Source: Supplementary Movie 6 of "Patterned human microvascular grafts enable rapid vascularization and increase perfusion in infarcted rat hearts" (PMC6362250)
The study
The authors line microchannels moulded in collagen gel with endothelial cells derived from human embryonic stem cells (RUES2 line). The cells can also grow sprouts from the channel into the gel. The authors study these vessels in culture and as grafts on rat hearts.

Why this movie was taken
It is part of the tests of how blood interacts with the engineered vessel wall. Vessels cultured for 4 days under gravity-driven flow were perfused live with citrated human whole blood. Platelets were labelled beforehand with a FITC-conjugated antibody to CD41a (green), a platelet surface protein. The view is a sprout at higher magnification than the companion movie, apparently without an activating drug, though the movie description does not state the treatment. It is a single wide-field fluorescence panel; only green is shown, and vessel walls, endothelial cells and red blood cells are not separately marked. There are 60 frames; no clock or scale bar is printed, and frame interval and flow direction are not given.

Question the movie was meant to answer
How do labelled platelets behave in a microvessel sprout during blood perfusion, and does their amount or position change?

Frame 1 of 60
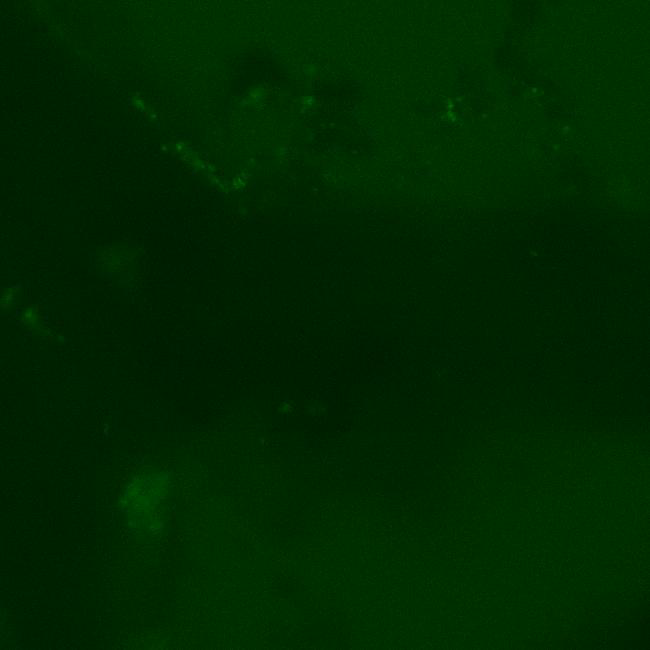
This system is a human microvessel, in which stem-cell-derived endothelial cells line a channel in collagen and send hollow sprouts into the gel, and whole blood is now meeting that lining. A quiet endothelium normally keeps platelets moving past by releasing nitric oxide and prostacyclin, degrading ADP and keeping von Willebrand factor stored. Where it is activated, or where a gap bares collagen, platelets can tether through GPIb and then hold firmly through integrins. Citrate binds calcium and so restrains clotting, but it does not fully prevent adhesion. The FITC antibody binds CD41a, the αIIb part of the fibrinogen receptor; it marks platelets whether resting or activated, so brightness reports platelet presence rather than activation.

At the start, platelets already occupy discrete sites: small groups and a string of puncta that bends sharply, as if following a sprout wall or a gap between cells, plus a larger, blurred patch that is probably an aggregate out of focus. The broad haze probably comes from labelled blood or free antibody outside the focal plane, while the dark band between could be gel or light-absorbing red cells. One frame cannot separate adherent platelets from slow or trapped ones; the test is which sites persist, grow or shed.

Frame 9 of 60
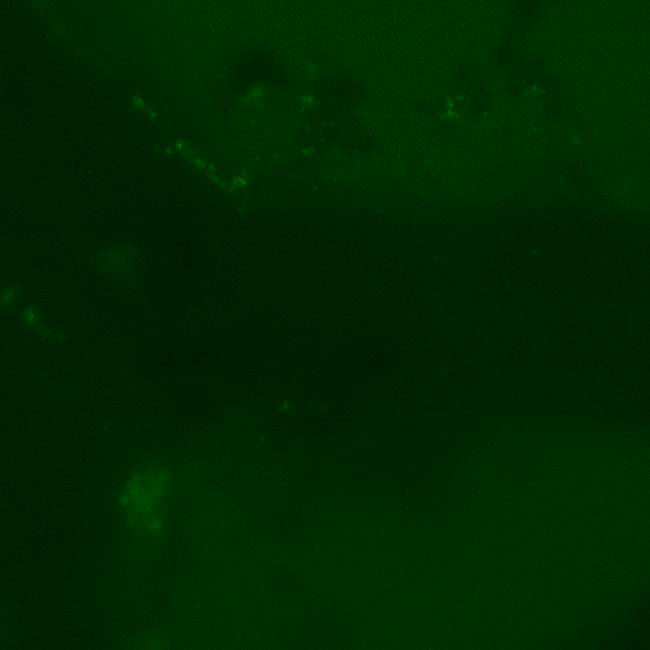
Blood is already carrying platelets through the sprout, past others that the wall holds. The bent string, blurred patch and small groups keep their places, which supports attachment or trapping. Between them, single platelets advance along a narrow curved route, all away from the string. One leaves the region just beyond the bend and moves steadily outward, pausing briefly partway; a second follows it late in the interval. At the far end of the sprout, another moves a similar distance along the sprout's curved edge. Flow through an open lumen explains this shared direction better than stagnant blood would.

The string is not quite fixed either. A lone punctum beside its upstream end begins to close in on it, as a platelet sliding along the wall would. Known GPIb–von Willebrand factor bonds allow such translocation but cannot hold firmly until integrins engage (PMC4284388); the movie does not show which receptors act. No aggregate clearly grows, and the dark band gains no platelets.

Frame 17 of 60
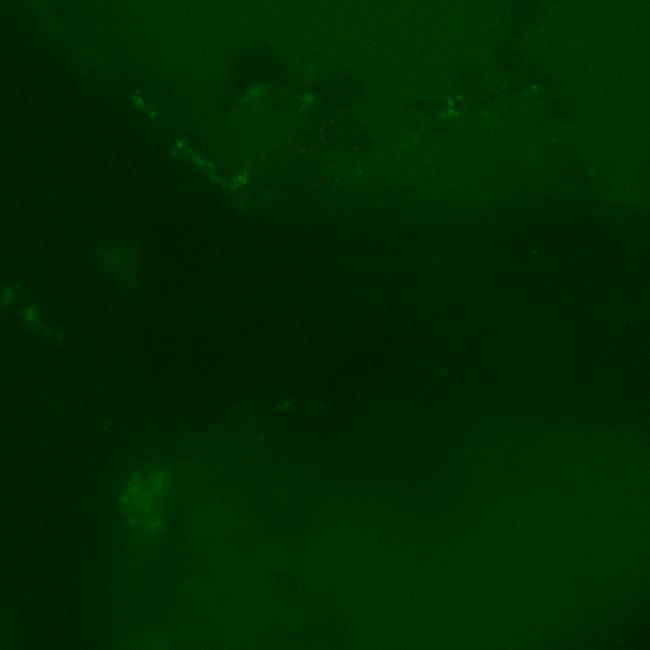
Platelets now separate clearly into a held fraction and a carried one, and the carried ones share one winding route through the sprout. The platelet that had paused beyond the bend moves on and is lost where the route dips, while the one behind it takes the same path. Farther along, faint smeared puncta cross in one or two frames, as expected of platelets in faster mid-lumen flow. At the far edge, the platelet followed earlier keeps going, then slows; another travels a parallel lane beside it. Parallel lanes suggest the lumen is several platelets wide there.

The punctum beside the string's upstream end reaches the string, so this deposit takes up at least one platelet by contact along the wall rather than from the passing stream. Otherwise the string, patch and groups keep their places and approximate sizes, as does the faint platelet signal in the dark band.

Held platelets are not visibly recruiting passers-by. Little release of ADP or thromboxane, or citrate limiting thrombin formation, could explain this, but neither is measured here.

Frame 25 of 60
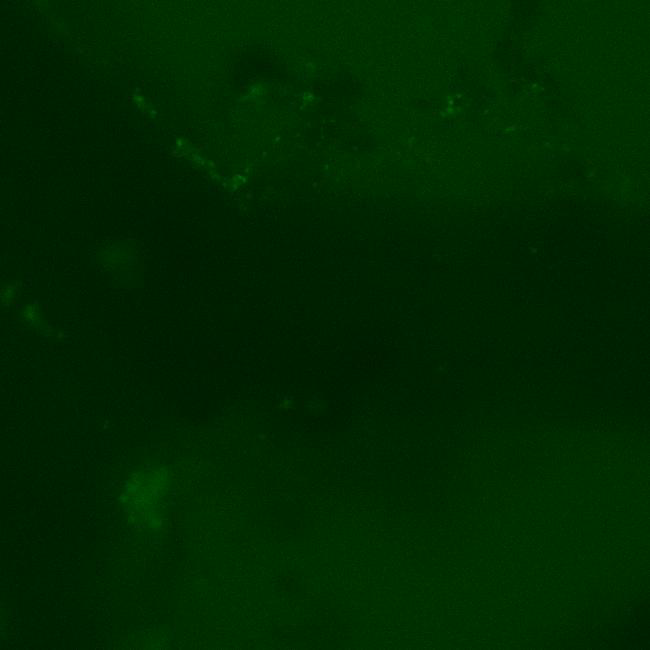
Single platelets change speed sharply as the sprout carries them, which points to local flow or wall contact rather than uniform drift. One platelet probably crosses beneath the middle group within a few frames, then slows beyond it to about its own apparent width per frame and can be followed outward. A second follows behind on the same route, still on the near side of that group, and a fainter one travels ahead in a lower lane. At the far edge, the platelet that had been slowing has now stopped. Translocation on short-lived GPIb–von Willebrand factor bonds could slow platelets this way, but so could a wider lumen or a position nearer the wall; without frame timing the two cannot be separated.

Just beyond the bend, two small puncta lie in a line leading from the string, and their fates diverge: one hardly moves, while the other heads off toward a near group. The sprout probably divides here, or two streams part along its wall.

The string, patch and groups stay without clear growth, so passing platelets are not building a visible thrombus.

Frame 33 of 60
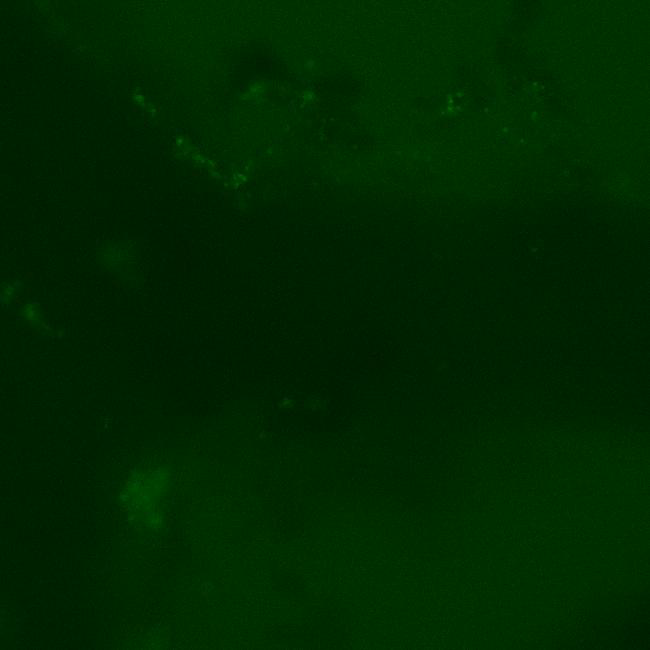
A carried platelet is being captured: the one followed beyond the middle group keeps moving away from the bend, then slows several-fold and almost stops beside the farther group. In other work GPIb–von Willebrand factor bonds support tethering and translocation but not firm adhesion, which needs integrins (PMC4284388). The slowing therefore favours wall contact over free drift, although a local drop in flow could also explain it and the receptors are not shown.

Capture is not permanent everywhere. The platelet that had stopped at the far edge is lost early in the interval, so that hold lasted only briefly, unless it left focus. Meanwhile two more single platelets appear behind the slowing one and creep outward. One of them is probably the follower from the near side of the middle group, which covered the intervening stretch in a few frames before it too slowed.

Near the bend, the two diverging puncta both persist: one hardly moves, and the other continues toward the near group, ever more slowly. The string, patch and groups hold without clear growth; exchange remains platelet by platelet.

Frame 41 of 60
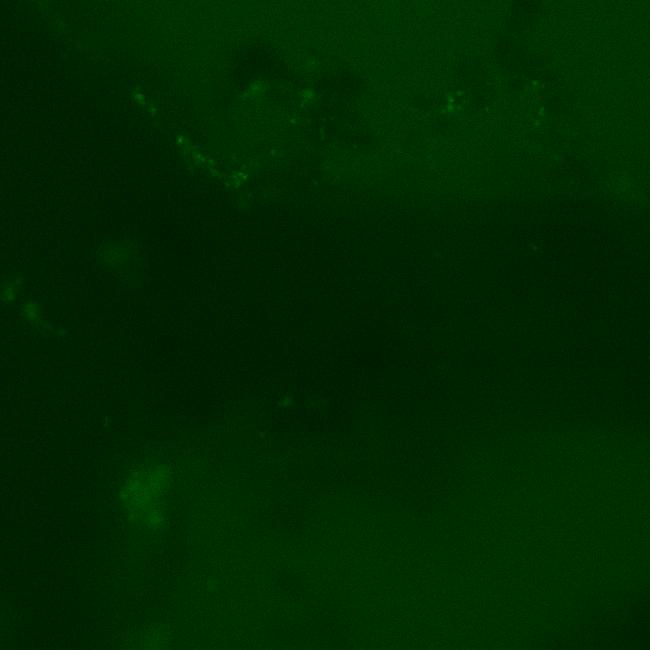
The wall beside the farther group now holds its captured platelet firmly: it takes a few last short steps and then stops. Platelets that pass close to it fare differently. One advances to lie just beside the captured platelet by the end, though it is still moving. The other passes below in a separate lane and keeps travelling toward the sprout's far edge, growing dim. Such different fates along nearby lanes fit a patchy wall or short-lived tethers that only sometimes convert to firm hold; distance from the wall, and so local flow speed, could differ too.

Nearer the bend, the platelet on its way to the near group becomes clearer. It is not a new capture, because it advances in small steady steps along the route it has followed since leaving the bend. Its neighbour at the start of that route still hardly moves.

The string, larger patch and dark-band platelet remain in place. One platelet arrested beside the farther group is the only clear local gain, far from the accelerating recruitment expected of a growing thrombus.

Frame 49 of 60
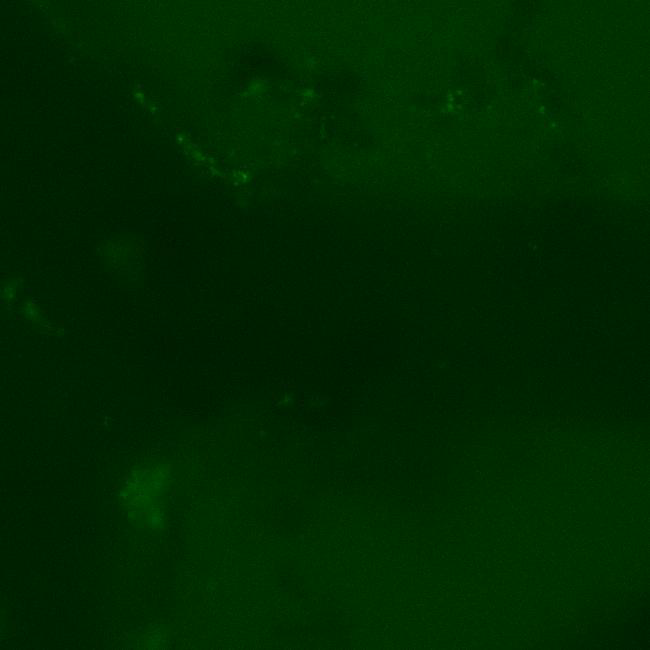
The platelet deposit at the string's bend rearranges: early in the interval, platelets between the straight arm and the bend shift into the bend in a step or two, leaving a gap behind them and a more compact cluster. They move the way free platelets travel, so flow may have dragged loosely tethered members downstream; contraction by platelet actomyosin, known in clots, could also draw them together. The deposit's overall brightness changes little, which fits rearrangement better than large loss.

Just beyond the bend, the platelet that had hardly moved lets go and travels outward, away from the route its neighbour took, so its long hold was reversible. The neighbour keeps edging toward the near group, more slowly than before.

Beside the farther group, the passing platelet goes by the captured one and creeps onward, opening a clear gap; its closeness was a pass, not a capture. The captured platelet itself does not move, so held and creeping platelets coexist at this site. Patch, groups and dark-band platelet stay in place, with no visible net thrombus growth.

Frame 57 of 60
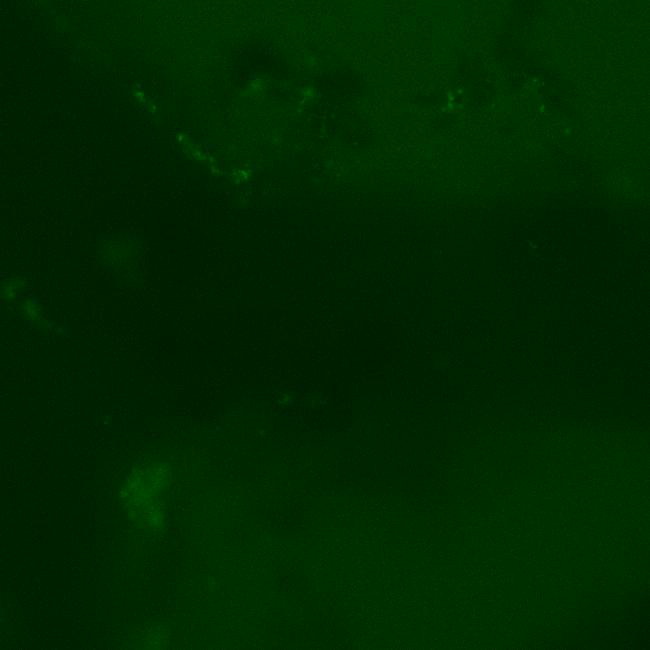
The sprout shows firm retention and slow transit side by side. The platelet that passed the captured one keeps moving away in the same direction in short steps, while the captured platelet and its group stay put. Having been nearly touching, they cannot differ simply because one site lacks flow; tether strength or distance from the wall probably differs.

Near the bend, the platelet followed toward the near group now lies close beneath it, almost as a tail, and its steps have become very small. It has slowed gradually all along this route, as would happen in a narrowing or dead-ending side path with weak flow, or with growing wall contact. Late in the interval, another platelet sets off along the same route at a faster pace. A shared route favours a branch stream over the near group actively pulling a platelet in, although contraction of linked platelets cannot be excluded.

The string's bend stays compact, with its gap open. The patch and dark-band platelet remain without clear growth, so long-held platelets have still not seeded a visible expanding thrombus.

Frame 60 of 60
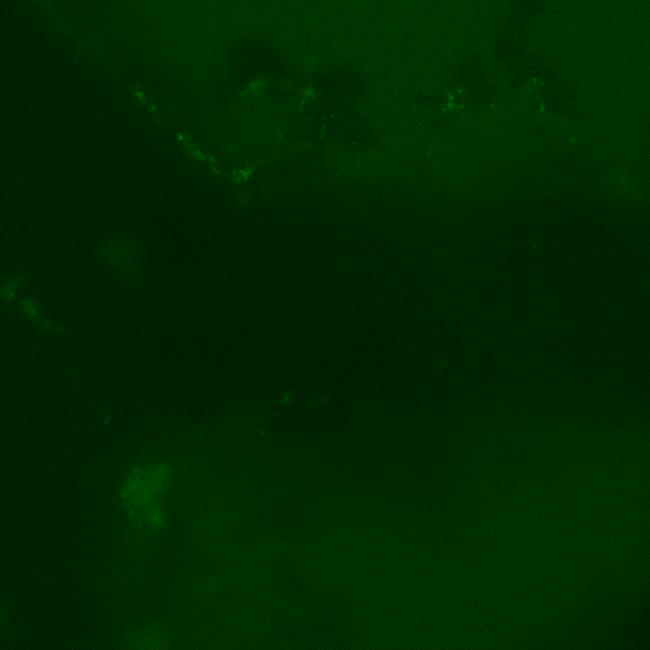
The movie ends with the sprout still open to passing platelets and still holding its long-standing ones. The platelet that passed the farther group takes a few more, slightly longer steps in the same direction, still uncaptured, while the captured one stays beside that group. Nearer the bend, the platelet at the near group barely moves, and the newer one behind it continues along the same route; three frames are too few to show whether the first has been firmly held.

The string's bend remains compact, and the larger patch and dark-band platelet remain in place.

Over the whole movie, then, CD41a-labelled platelets cross the sprout one at a time in one general direction. They pause at the wall and leave again, with one lasting arrest after a followed approach and no runaway recruitment. The deposits rearrange more than they grow. That is compatible with endothelium limiting platelet activation, but citrate, slow local flow or the unstated treatment could contribute, and how the initial deposits formed was not recorded.

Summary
Endothelial cells line this microvessel sprout and form the surface that perfused blood meets. A quiet lining normally restrains platelets, whereas activated cells or exposed collagen can capture them. CD41a marks platelets whether resting or activated.

Timing is by frame number only. At frame 1, platelets already form a bent string, a larger blurred patch and small groups; how these formed was not recorded. Once a slow shared drift of the field is allowed for, most stay in place to frame 60. Around them, from the first frames, single platelets travel along a winding route from the string's bend toward the far end of the sprout, all in one general direction and at speeds that differ about tenfold from place to place. One slows near frame 30, stops beside the farthest group by about frame 38 and stays to the end. Others pause and leave: a far-edge platelet stops from about frame 18 to 26, and one just beyond the bend lets go between frames 41 and 46. The string takes up a neighbouring platelet by about frame 17, and its bend becomes compact at frames 43–45. Exchange is platelet by platelet, with no expanding thrombus.

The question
The movie answers this partly. Platelets are either retained at fixed sites or carried through the sprout, pausing at the wall on the way. Position changes are local. The amount stays nearly constant: the number of resolved spots shows no trend, and the string and patch each end within roughly a tenth of their starting brightness. The same count more than doubles in the lower-magnification companion movie, so accumulation on that scale would have been detected here.

The movie cannot show whether endothelium or collagen holds the deposits, or whether platelets are activated. Citrate, and possibly the antibody on the fibrinogen receptor, may limit growth. Without timing, flow rate, a stated treatment or a matched control, it cannot establish that the vessel wall resists thrombosis.

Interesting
1. The string's bend tightens and a gap opens beside it within frames 43–45, with little change in brightness. The shift follows the direction of passing platelets, so drag on loose members is the simplest guess; platelet actomyosin could also contract the deposit. Confidence is good for the rearrangement, low for its cause. Confocal stacks with and without blebbistatin-treated platelets, at two flow rates, would test it.

2. Beside the farthest group, one platelet arrests for at least 20 frames while another passes close by without stopping (frames 41–60). The wall may carry patchy von Willebrand factor, or the two may ride at different depths. Confidence is high for the behaviour, low for the cause. Tracking with timestamps and flow beads, then blocking GPIb–von Willebrand factor binding, would separate rolling from drift.

3. The string's platelets lie along a narrow line throughout, perhaps on a cell junction, exposed collagen or a von Willebrand factor strand. In activated engineered vessels, such strands bind platelets and thicken near the inside corner of turns (PMC4522708). Whether that applies here is a guess. Staining VE-cadherin, collagen and von Willebrand factor at the same site would distinguish these.

